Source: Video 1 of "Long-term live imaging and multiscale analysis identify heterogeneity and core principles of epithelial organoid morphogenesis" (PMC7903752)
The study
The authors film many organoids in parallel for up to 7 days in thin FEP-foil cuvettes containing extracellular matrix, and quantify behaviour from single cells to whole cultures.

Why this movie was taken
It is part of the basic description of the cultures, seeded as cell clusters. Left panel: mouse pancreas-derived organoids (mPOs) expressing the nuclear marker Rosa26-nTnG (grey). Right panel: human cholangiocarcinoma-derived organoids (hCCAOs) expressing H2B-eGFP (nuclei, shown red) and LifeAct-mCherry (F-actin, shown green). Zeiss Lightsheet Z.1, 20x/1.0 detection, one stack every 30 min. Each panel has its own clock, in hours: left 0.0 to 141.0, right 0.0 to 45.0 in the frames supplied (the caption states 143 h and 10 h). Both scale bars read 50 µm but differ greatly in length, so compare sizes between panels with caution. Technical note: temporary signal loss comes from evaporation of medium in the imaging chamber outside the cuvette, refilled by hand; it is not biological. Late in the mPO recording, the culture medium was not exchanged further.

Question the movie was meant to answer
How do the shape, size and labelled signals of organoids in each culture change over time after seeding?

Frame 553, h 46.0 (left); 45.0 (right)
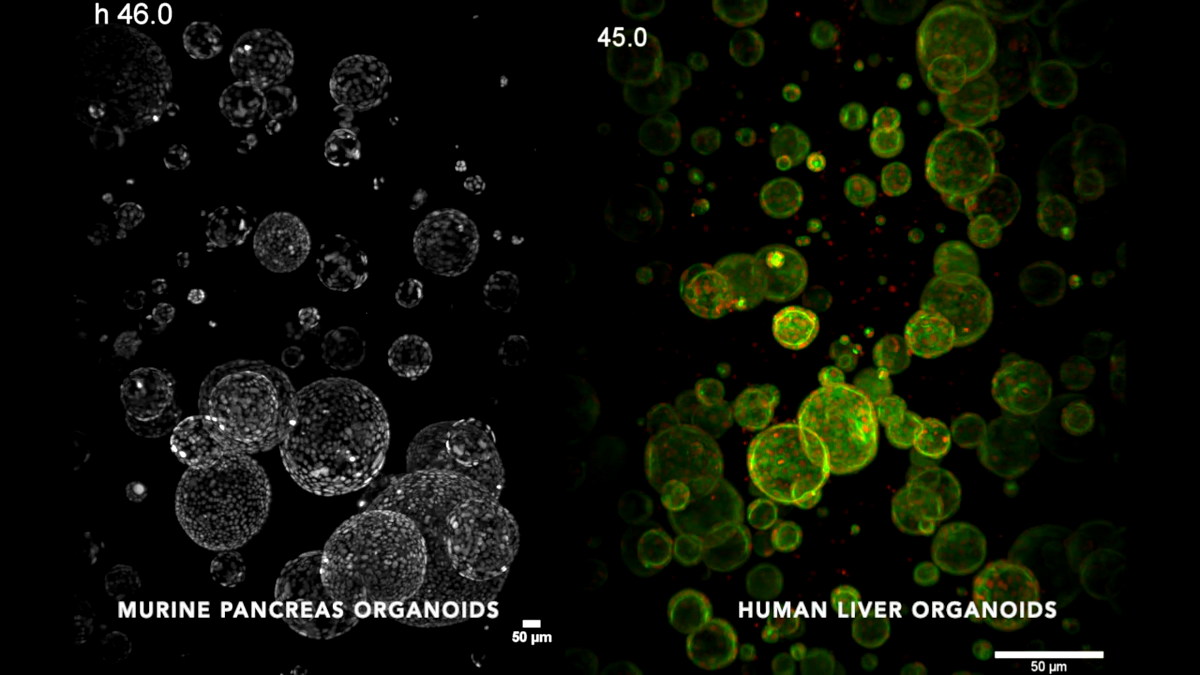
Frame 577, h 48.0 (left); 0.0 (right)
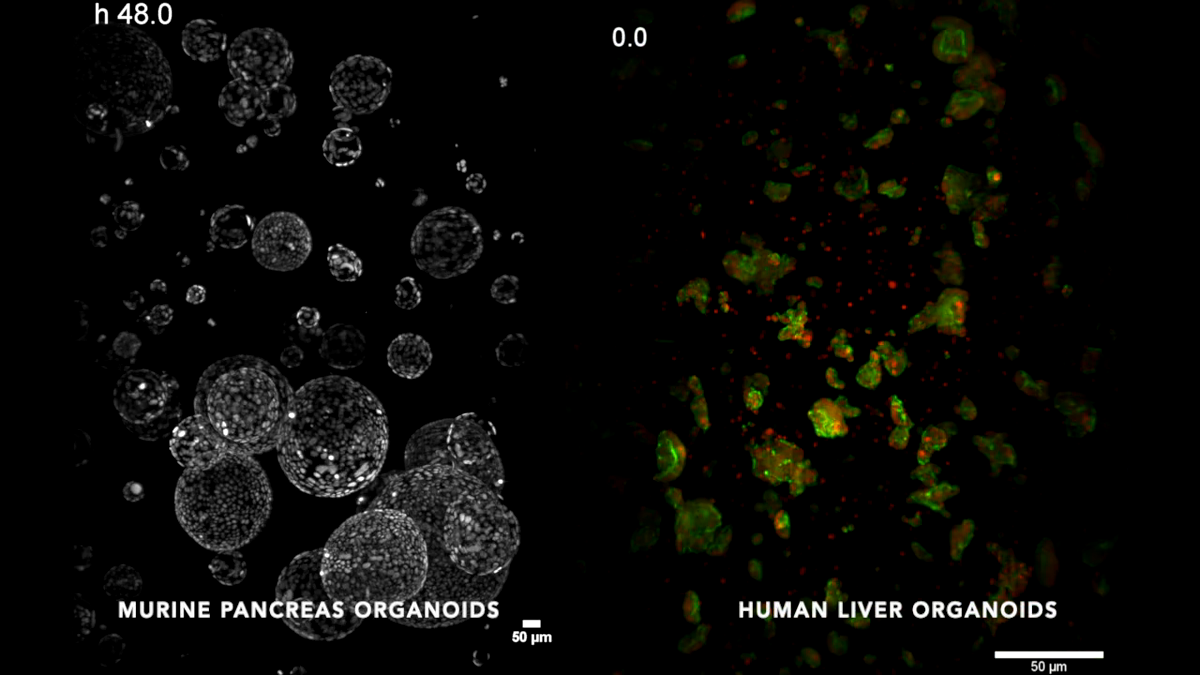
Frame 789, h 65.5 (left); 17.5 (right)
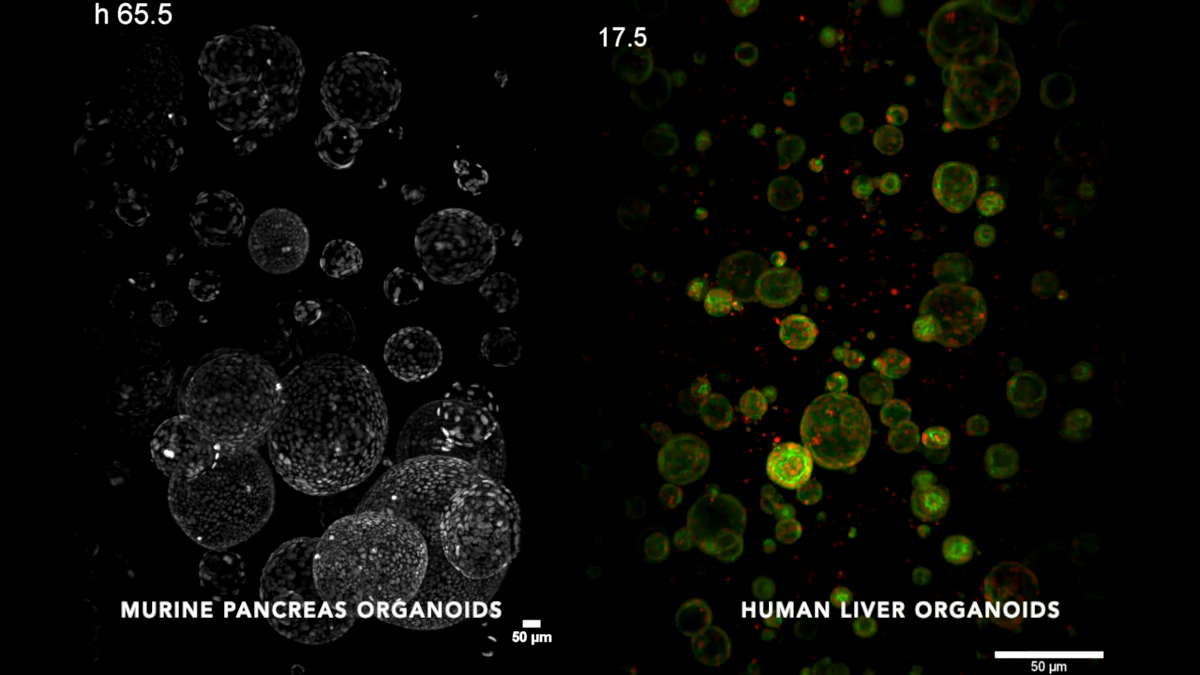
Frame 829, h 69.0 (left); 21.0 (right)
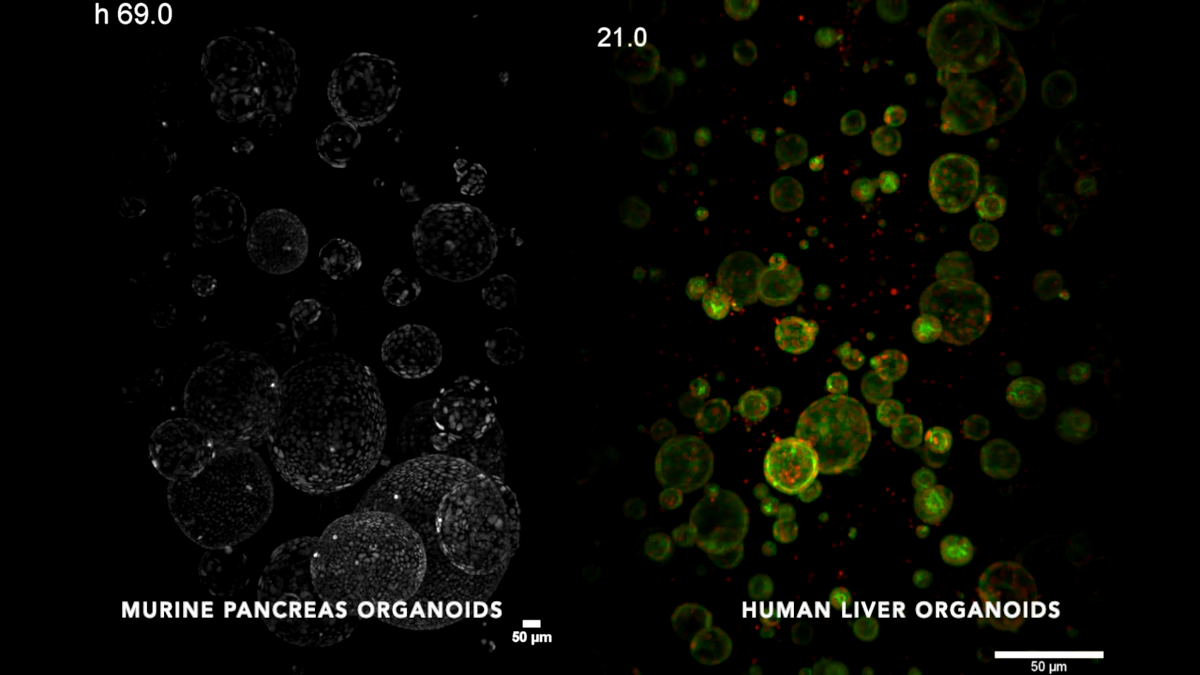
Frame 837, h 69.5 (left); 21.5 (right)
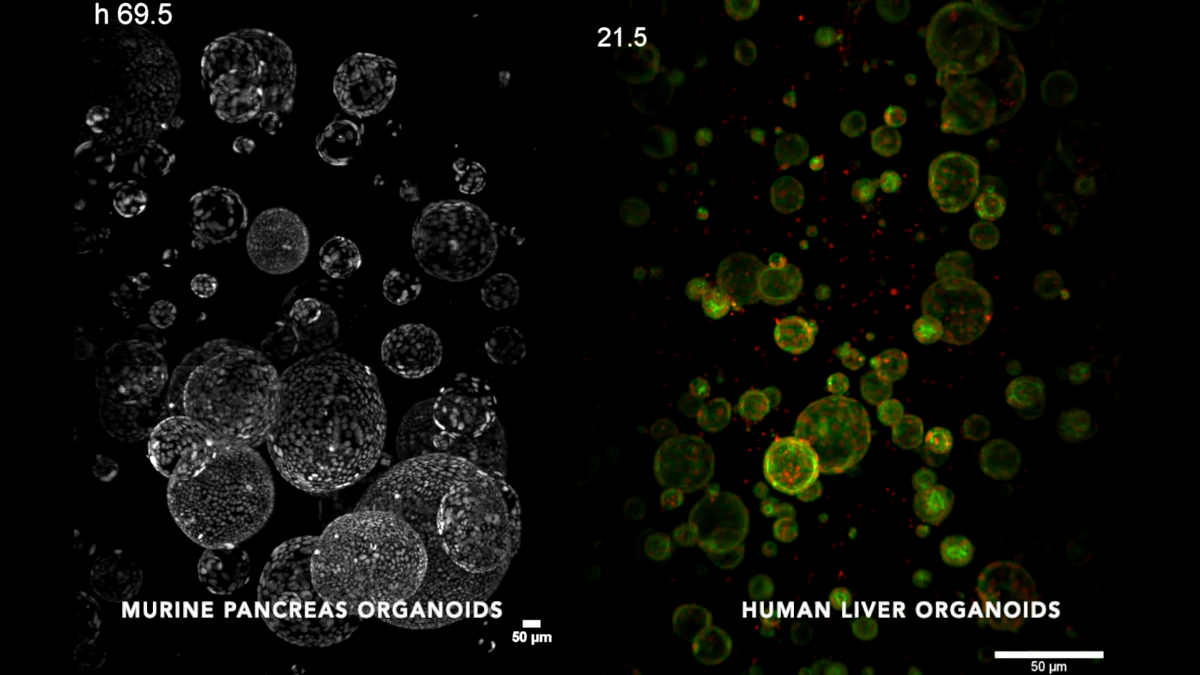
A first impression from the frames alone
Dense cysts hold a nearly constant size for tens of hours without visible leak cycles. Frames: both begin as sparser shells, become packed with small nuclei by about 46 to 48 h, then change diameter little until about 124 h while sparse neighbours swell, leak and collapse. Inference: added cells and lumen inflation become uncoupled. Secretion may fall, basal leakage may balance it, or a stiffer wall or matrix may set a size. This suggests two organoid states, sparse and leak-prone versus dense and size-stable, and not simply a range of sizes.

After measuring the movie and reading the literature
Two dense organoids hold size while neighbours collapse
In one mouse pancreas culture, 2 of 2 hollow organoids with tightly packed nuclei that could be tracked cleanly kept nearly the same size for about 60 hours, while 7 of 7 other tracked organoids abruptly lost volume at least once; whether packing is the reason is untested.

Tests that would decide the claim could not be run: 3D nuclear counts, a formal cluster test, tracking of the remaining dense organoids, and a second culture.

Mouse pancreas organoids are fluid-filled shells that inflate, rupture and deflate. The first reader noted two dense shells that seemed not to. The plateau is real: sphere A stayed within 191-202 µm and sphere B within 301-323 µm from 62 to 122 h, with no one-hour volume loss above 3%. The same tracker found at least one loss above 15% in 7 of 7 other organoids, three of these losses checked by eye. So 2 of 2 scoreable dense organoids held size. A third dense sphere could not be scored, and a large untracked dense one shrank by 114-120 h.

The account of onset is wrong. Both were shells by 8-24 h, packing rose gradually, and both grew about 20% in volume between 46 and 60 h. Small early steps of 5-6% also occurred.

Size alone does not separate the two from the leakers, whose mean diameters span 129-399 µm. Events fell with apparent density across eight organoids (-0.92) and did not follow diameter. But this was post hoc, in hand-picked organoids of one cuvette, and it includes late degeneration. Restricted to events before 96 h the correlation is about -0.75, and without A and B about -0.5 (hand calculation). S3, nearest in size to A, did not collapse until 97.5 h, and shared A's nuclear texture at 46-52 h. Sparseness may therefore follow from swelling rather than cause leaking.

The interpretation cannot be decided. Swelling stops, but continued cell addition is unproven because the counts saturate. Two states are not established: C and S3 lie between the extremes. Low secretion, slow leakage and a stiff wall or matrix are untested, since only nuclei are labelled.

The source already reports density differences (Figs. 3, S8), and its dense organoid collapsed twice against three times for a comparable sparser one (Fig. 4); it finds no correlation of oscillation with neighbour number or distance. Dense shells are thus not leak-free in general. Left as new is a rupture-free plateau of about 60 h in two organoids beside leaking ones of smaller and larger size. The nearest other paper opened, PMC12807866, links permeability, pressure and proliferation to lumen shape, not to rupture.

Next step: in the authors' 3D segmentations, relate rupture rate to cell density before each event at matched volume.

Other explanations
1. No inflation, so nothing to rupture: A and B simply stop swelling after 60 h, and high density is the result. For: texture of A equals S3 at 46-52 h, and S3 then swells and thins. Against: A and B were already nearly free of steps while inflating. About 0.3; why inflation stops is untested.
2. Seeding history or initial cluster size, stressed by the paper. For: A is a compact sphere by 8 h. Against: R1 was about 115 µm at 12 h versus 126 for A and leaked repeatedly. About 0.2; may act through 1 or through density.
3. Size-only rule of the paper. Against: A is small and does not leak; C is largest and drops 19% and 32%. About 0.1. Part-support: S3, similar to A, also did not leak before 97.5 h.
4. Growth rule N at least t² prevents rupture. Against: area is flat for 60 h. N of A could not be measured. About 0.05.
5. Missed collapses: 30-min sampling, z-swelling hidden by projection, 43-45.5 h excluded. Against: tracker detects losses in 7 of 7 others. About 0.05.
6. Two discrete states: C and S3 are intermediate in density; n = 8 cannot test clusters. Not established.
7. Late nutrient decline: explains the general shrinkage and inflates late event counts, but not the losses at 63-94 h in 6 of 7 neighbours.

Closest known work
PMC7903752 (source; opened), nearest: same mPO culture type, size oscillations, density heterogeneity, and fewer events (2 versus 3) in the denser of two comparable organoids. Left as new: two dense organoids with a plateau of about 60 h and no rupture step, next to leaking organoids spanning smaller and larger sizes.
PMC12807866 (opened, selected passages): permeability, lumen pressure and proliferation set lumen shape in embryonic pancreatic organoids; spherical ones largely exclude 10 kDa dextran. Differs: shape and permeability, not rupture cycles against packing.
Search abstracts only, not opened: PMC11269295, PMC12238380, PMC12373292, PMC13369021. Sebrell et al. known only through the source's discussion.

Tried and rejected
Nuclear counts over time as proof of continued cell addition: rejected for A, weak for B (apparent 39 at 48 h to 53 at 100 h), because the counter saturates near 45-59 in simulations made at A's size. Dense sphere E: excluded for overlap, so it neither supports nor refutes. Size match of A with S3: weakened, since S3 first collapses at 97.5 h. S1 counts may include a tracking dip near 73 h. Rotation of A and B and a two-cluster test were not run.

